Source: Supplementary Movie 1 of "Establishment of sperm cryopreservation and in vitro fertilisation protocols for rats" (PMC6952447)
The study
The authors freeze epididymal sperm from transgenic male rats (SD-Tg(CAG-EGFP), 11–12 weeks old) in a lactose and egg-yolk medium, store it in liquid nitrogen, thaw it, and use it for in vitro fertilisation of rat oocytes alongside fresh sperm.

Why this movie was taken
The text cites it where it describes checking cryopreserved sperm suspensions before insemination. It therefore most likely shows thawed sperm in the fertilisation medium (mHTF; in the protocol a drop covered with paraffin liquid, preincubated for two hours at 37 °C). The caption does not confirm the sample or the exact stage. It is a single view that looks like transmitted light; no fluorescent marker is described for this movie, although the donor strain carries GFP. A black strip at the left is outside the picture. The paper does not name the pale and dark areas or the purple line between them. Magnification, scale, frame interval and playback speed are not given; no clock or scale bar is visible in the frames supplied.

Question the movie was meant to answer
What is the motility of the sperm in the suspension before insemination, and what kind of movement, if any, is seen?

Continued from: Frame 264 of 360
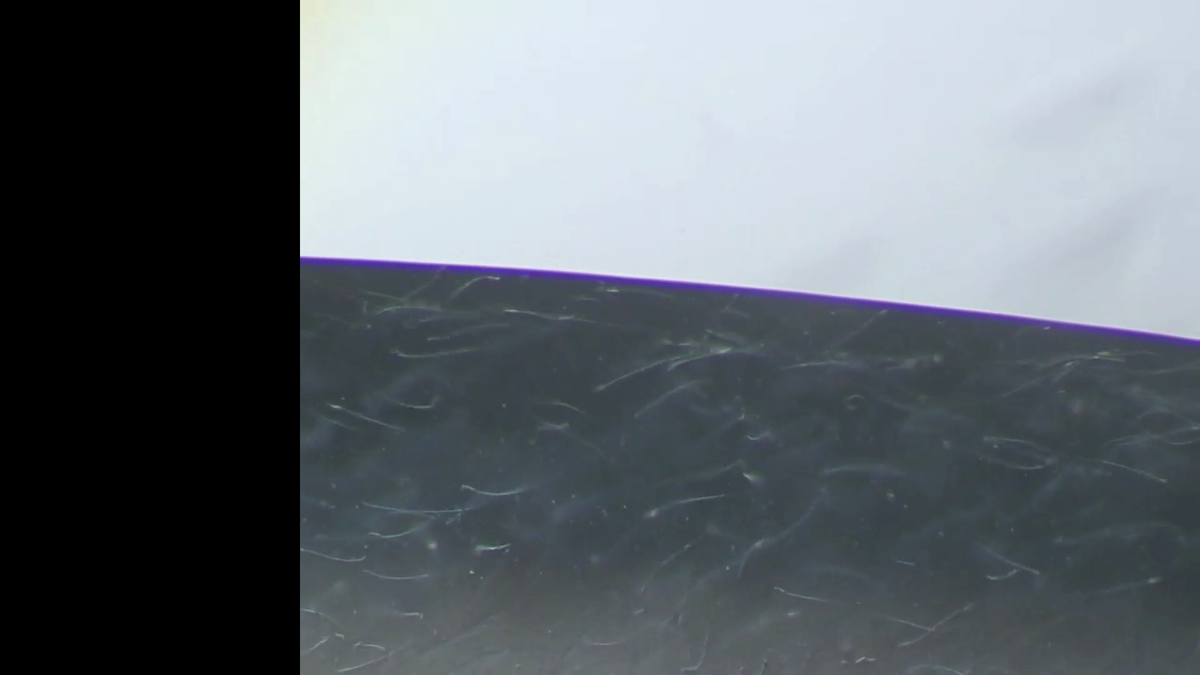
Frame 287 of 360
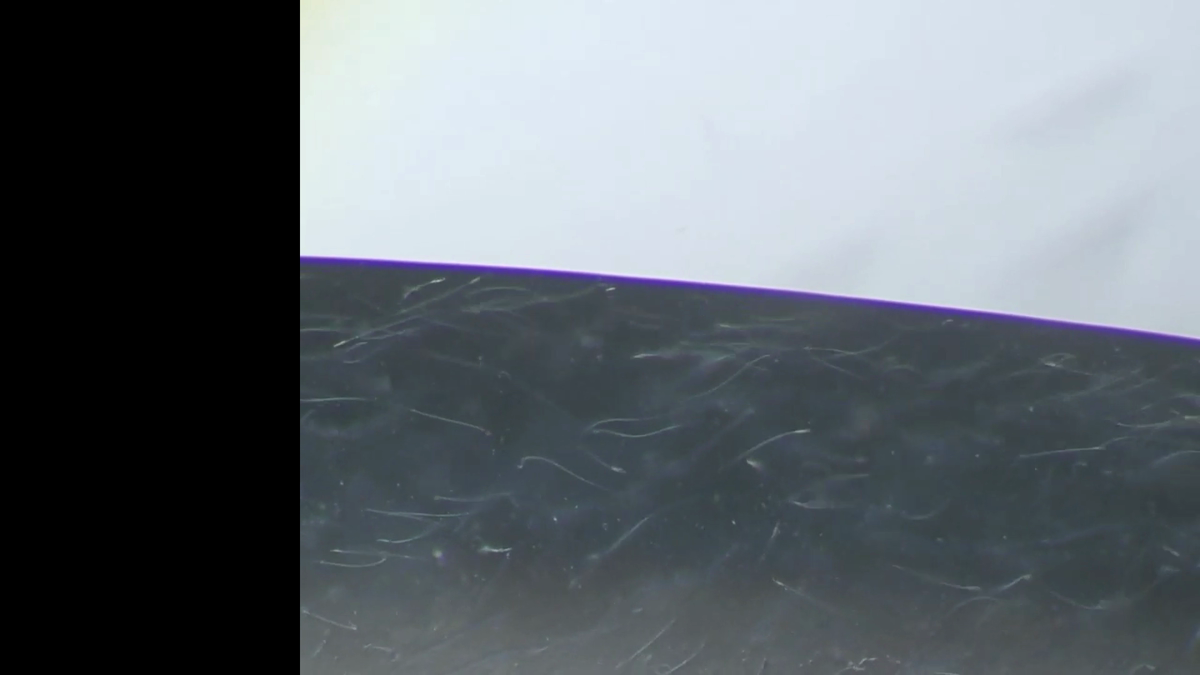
The suspension remains motile, and this interval shows how easily held and passing cells are confused. The bright-headed sperm mid-drop holds its place and its short fan keeps its form, so it gives no sign of beating. Lines appear beside it twice, but the clearest views show them with bright leading ends of their own. They are most likely neighbours swimming past rather than its flagellum. Below it, another flagellum keeps one end near the same spot as the rest lengthens, bends and fades, which is consistent with tethered activity.

The sperm I have been following since it left its held position advances by about 30% more of its visible tail length, its front hooking and straightening at least twice, so its thrust is sustained. The nearly straight cell lower down keeps its bright end in place, yet its tail swings modestly to a steeper angle. It is still stuck, but weak beating or stirring is possible, so stillness of position alone should not count as death. The small hooked profile beside the round speck shows no lasting change. Elsewhere, swimmers replace one another quickly, especially near the edge, so motility persists, but the motile fraction and any hyperactivation remain unmeasured.

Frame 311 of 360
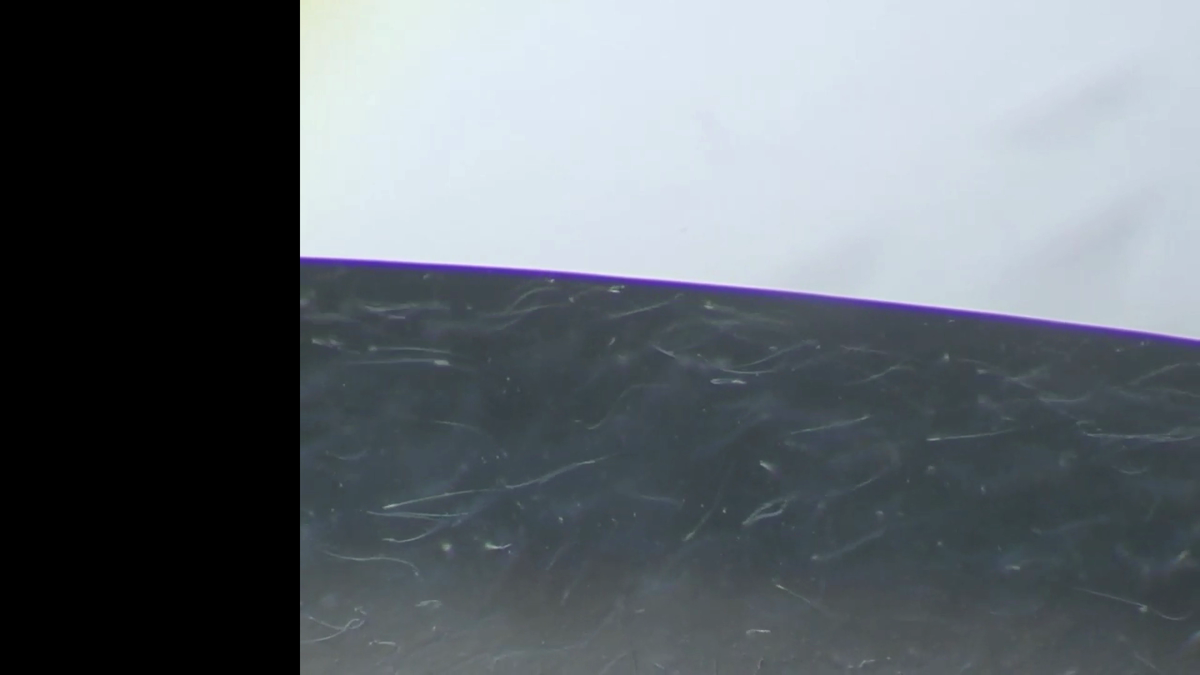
The suspension is still motile, and one flagellum now shows repeated bending in a cell that travels little. In the middle of the drop, this sperm's curved end goes from hooked to straight, back to hooked, then straight again, while the cell shifts only slightly. That recovery and repetition favours active axonemal bending over a rigid or passively nudged tail, though most of the force yields no travel.

Beside it, a nearly straight-tailed sperm advances head first by about 30% of its visible length, then fades, probably leaving focus. Lower down, the sperm I have been following advances the opposite way by about half its visible tail length, again arguing against drift. It passes two profiles that keep their place and shape, as stuck or inactive cells would. Since leaving its held position it has swum more than two visible tail lengths in about 117 frames without an obvious stop.

Nearer the edge, a small loop appears and stays in one place, flattening as it persists. Coiling or a tight bend could explain it; freezing injury remains unproven.

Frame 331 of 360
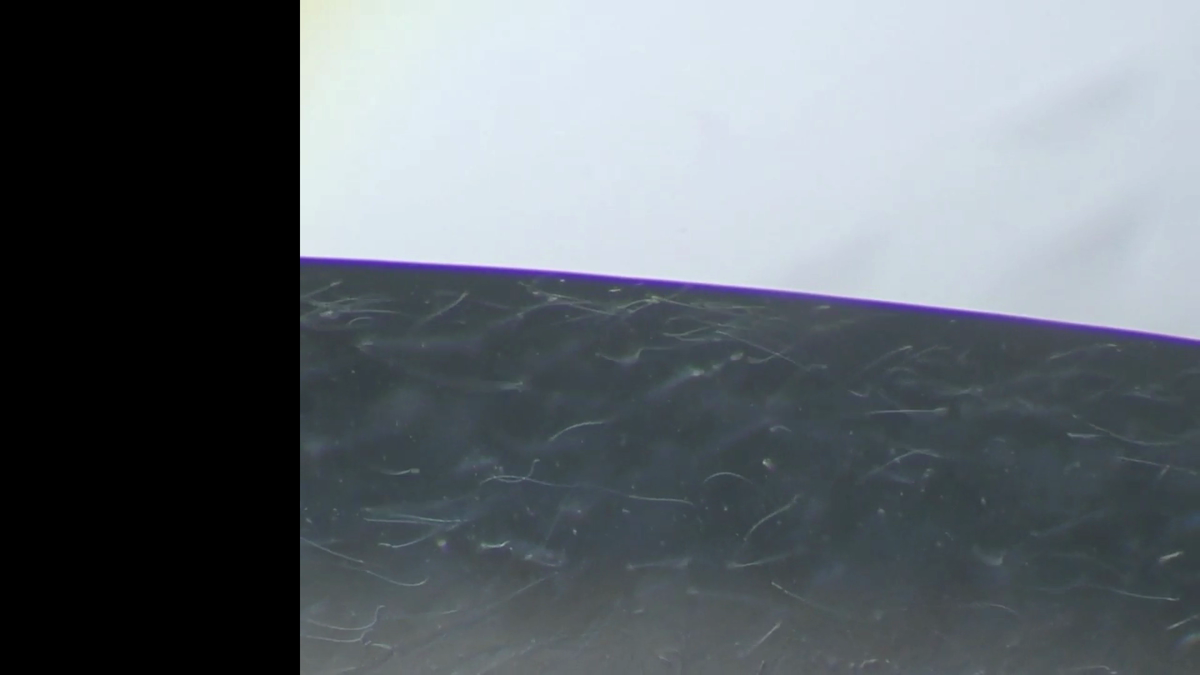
The suspension stays motile, but thrust still varies between neighbours. Mid-drop, the sperm whose front had been hooking almost in place now advances head first by roughly a third of its visible tail length, its tail trailing in a gentle arc. A strongly bent profile then lies there. A second bright end shows on that tail in the last few frames, so a crossing neighbour is likelier than one flagellum bending so sharply. A cell that beats with little travel in one stretch can therefore progress in the next.

Lower down, a flagellum goes from curved to nearly straight and back to arched while its leading end stays near one spot, suggesting an active axoneme in a held cell. Just above, two nearly straight profiles and a curved one keep their shapes and places, as immotile or stuck cells would.

The small profile beside the round speck briefly looks longer, then regains its form. A passing cell probably overlapped it, which fits an inactive body rather than a beating one. The loop near the edge also disappears, weakening the idea of permanent coiling, though it may simply have left focus.

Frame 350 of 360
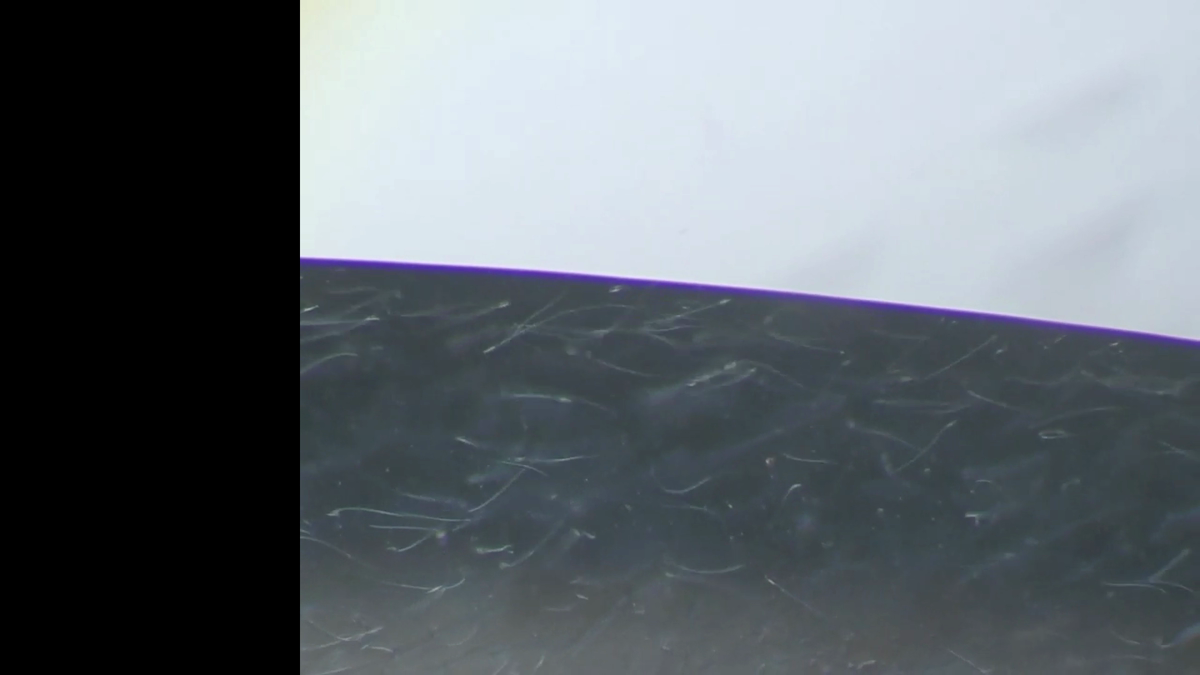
The suspension is still motile near the end of the movie, with propulsion, beating in place and inactivity side by side. Mid-drop, two sperm separate in opposite directions: one advances head first by roughly a third of its visible tail length before fading, the other moves less, and both keep fairly straight tails. Their opposed paths again indicate self-propulsion and suggest low-amplitude or out-of-plane bending.

Closer to the small hooked profile, another sperm holds its bright end, probably its head, nearly fixed while its tail swings to a steeper angle. Its axoneme is probably working without yielding travel, though a roll or a crossing tail could contribute. The hooked profile itself keeps its form, favouring an inactive cell or fragment.

A compact closed loop appears mid-drop and persists almost in place. A coiled flagellum is plausible, as is tight circling, but freezing injury remains unproven. Motility thus shows no obvious decline, while the motile fraction and hyperactivation remain unmeasured.

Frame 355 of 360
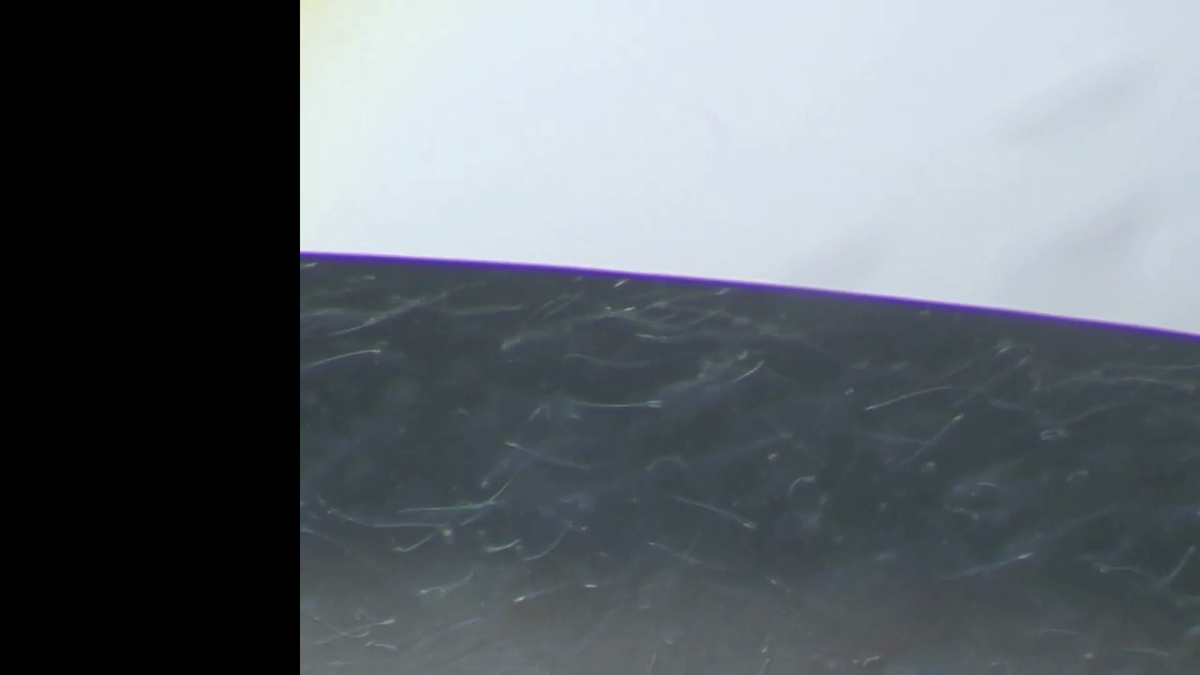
The suspension is still motile, and one sperm in the upper part of the drop shows bending linked to travel. Its flagellum first forms an arch and then lies almost straight while the head advances by roughly 30% of the visible tail length, after allowing for a small jolt of the whole field in the last frame. The bend has presumably passed along the axoneme or rotated out of the focal plane. Two successive frames are almost identical, so the apparent halt midway is a repeated image, not a pause in beating.

Lower in the drop, another flagellum keeps its lower end fixed while its far part goes from nearly straight to hooked and back to a shallow curve. A second sperm crosses that far part, so the hook may be an overlap and active bending in a held cell is only one reading. The short bent profile just beside it keeps its shape and place, as an inactive cell would.

The compact mid-drop loop remains in one spot, favouring a coiled or tightly bent flagellum over a wide swimming circle, although its cause remains unknown.

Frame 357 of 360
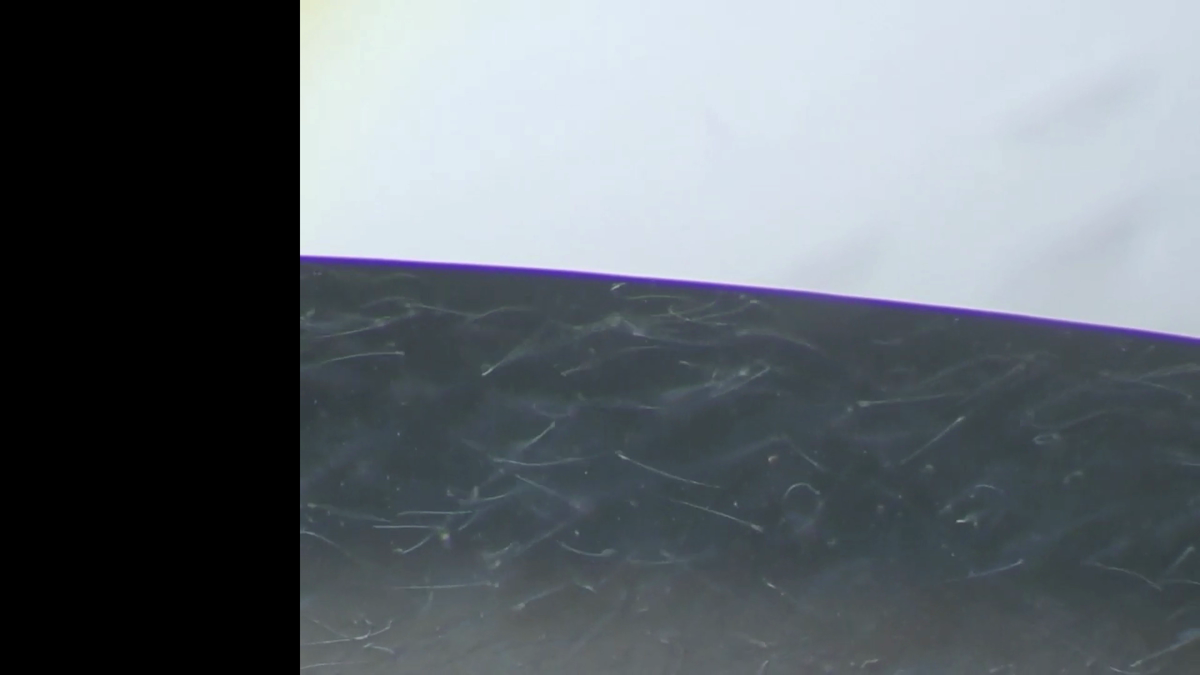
The suspension is still motile, and single sperm show bending coupled to modest thrust. Near the drop's edge, one sperm goes from nearly straight to sharply arched just behind its head and back to nearly straight, gaining about a quarter of its visible tail length, mostly as it straightens. A bend starting near the head and passing down the axoneme would do this. Mid-drop, another advances the opposite way by a slightly smaller amount while its tail swings from a slope into a shallow arc. The edge and the stuck cells shift together as the field settles after its jolt, so only movement beyond that counts as swimming.

Two nearly straight tails next to the round speck keep their shapes, as inactive cells would. The short bent profile there keeps its form at first, then blurs where another flagellum lies across it, so its state can no longer be judged. Nearby, a bent profile gives way to a broad arch with a bright front, but two sperm cross at this spot, so one held flagellum opening is not established. The compact loop opens slightly but persists, still favouring a coiled tail.

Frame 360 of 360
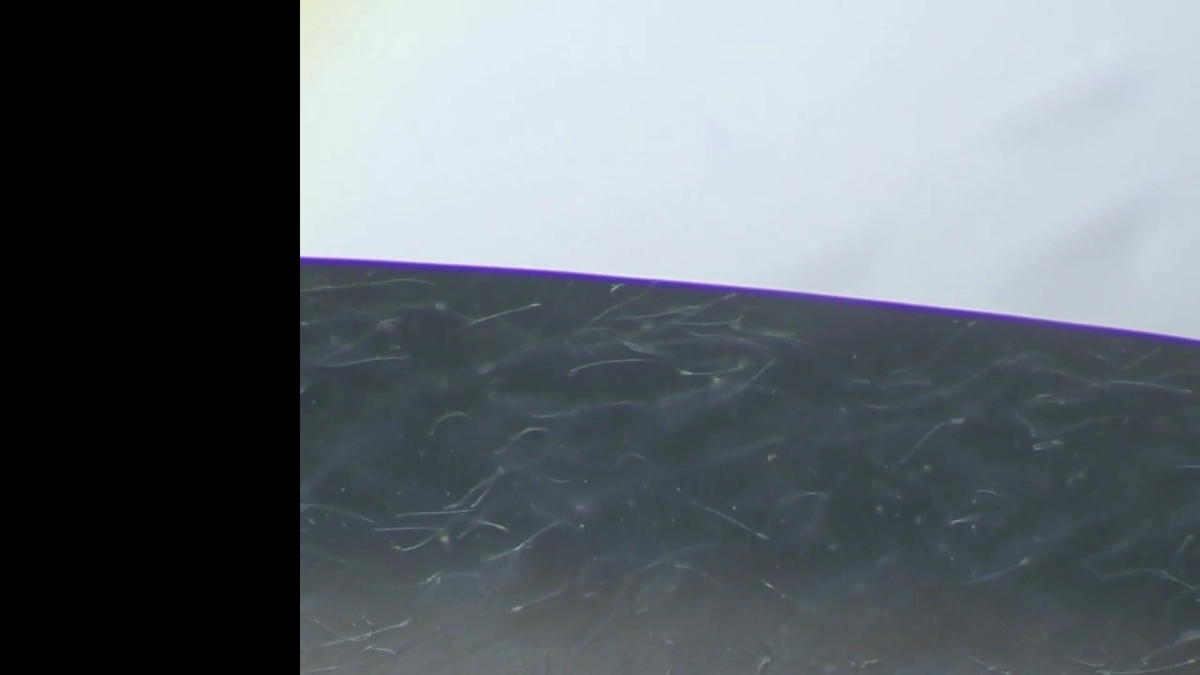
The suspension is still motile at the last frame, and these final changes mostly show flagella bending in cells that gain little ground. Mid-drop, one sperm's bright front region goes from straight to hooked and then to a broader arch in nearly the same place, as an active axoneme would do in a held or slowly progressing cell. Close by, another keeps its bright end, probably its head, almost fixed while its straight tail takes on a shallow S. The first two images are nearly identical, so that stillness is not a pause in beating.

The broad arch straightens as its head moves slightly forward, then is lost, so it was a transient bend. The compact loop narrows but keeps its place and length, as a hairpin or coiled tail turning edge-on would. The straight tails beside the round speck remain unchanged, whereas the short bent profile is no longer distinct beneath a crossing flagellum.

The movie therefore shows progressive, in-place and apparently inactive cells together, at least one cell that appears to have changed from held to progressive, and no obvious loss of motility. It does not establish the motile fraction, swimming speed or hyperactivation.

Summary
These sperm, probably thawed rat cells, swim when dynein slides the axoneme's microtubules, using ATP to bend the flagellum. In sperm generally, bends travelling along the tail push fluid backward and give net thrust. Only frame numbers are available as times, and every fifth frame repeats the one before.

At frame 1, single cells lay at several depths, many roughly along the drop's edge. By frame 26, sperm advanced head first in opposite directions while neighbours stayed put, which one current cannot explain. Two sperm swam side by side from about frame 46 to 96, their overlapping tails imitating one wide-beating flagellum. Other flagella bent without carrying the cell far (frames 124–160 and 287–311), suggesting working axonemes in held cells. One hooked sperm, held from about frame 124, unfolded its front around frames 193–194. It was then followed for about 117 frames over more than two visible tail lengths. Straight tails near the round speck kept their shapes, as did a short bent profile until another tail crossed it near frame 357. Frame-to-frame change stayed within a few per cent from start to end, so motility showed no obvious decline.

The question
The movie answers partly. Many sperm are motile, and three behaviours coexist: head-first progress (frames 1–26, 96–124 and 194–311), bending with little or no travel (frames 124–160, 287–311), and no visible movement. Over stretches of about 20 frames, roughly a tenth of the in-focus tail signal stays in the same place, so most of it moves. This is not a motile fraction, because cells overlap, leave focus and beat in place. The behaviours are not fixed either: a sperm held for some 70 frames later swam. The sperm followed longest covered about 2% of its visible tail length per frame. Without scale or frame interval, that gives no speed or beat frequency, and hyperactivation is not established. Nor does the movie show that freezing caused the inactivity, because the sample is unconfirmed and there is no fresh-sperm comparison here.

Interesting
First, the hooked sperm that unfolded and swam off (frames 124–311) shows that a brief count of travelling cells would underestimate working axonemes. In mouse sperm, surface attachment can be reversible (PMC4354980). I am fairly confident that it is one cell, less so about why it was held. Longer tracking, non-stick dishes and a viability dye would separate held, weak and dead cells.

Second, tails lie along the drop's edge throughout: about four-fifths of the in-focus tail signal next to the edge is within 20 degrees of it, falling to about three-fifths two to three tail lengths away. Sperm elsewhere follow boundaries, but in bull sperm wall preference was negligible beyond about one body length (PMC4876399). The edge alone may therefore not explain it; drift, which carried one cell tail first before frame 264, or directional lighting could add to it. Confidence in the gradient is good, in its cause low. Tracking orientation against distance from the edge, with immotile controls, would test this.

Third, compact loops near the edge (frames 98–143 and 295–319) and mid-drop (frames 335–360) kept their places for 24 frames or more, while swimmers' tails reshaped within a frame or two. Hairpin or coiled tails would do this, and osmotic stress in freezing is one possible cause. I am moderately confident of the shape, unsure of the cause. Counting such loops in fresh and thawed sperm would show whether freezing matters.

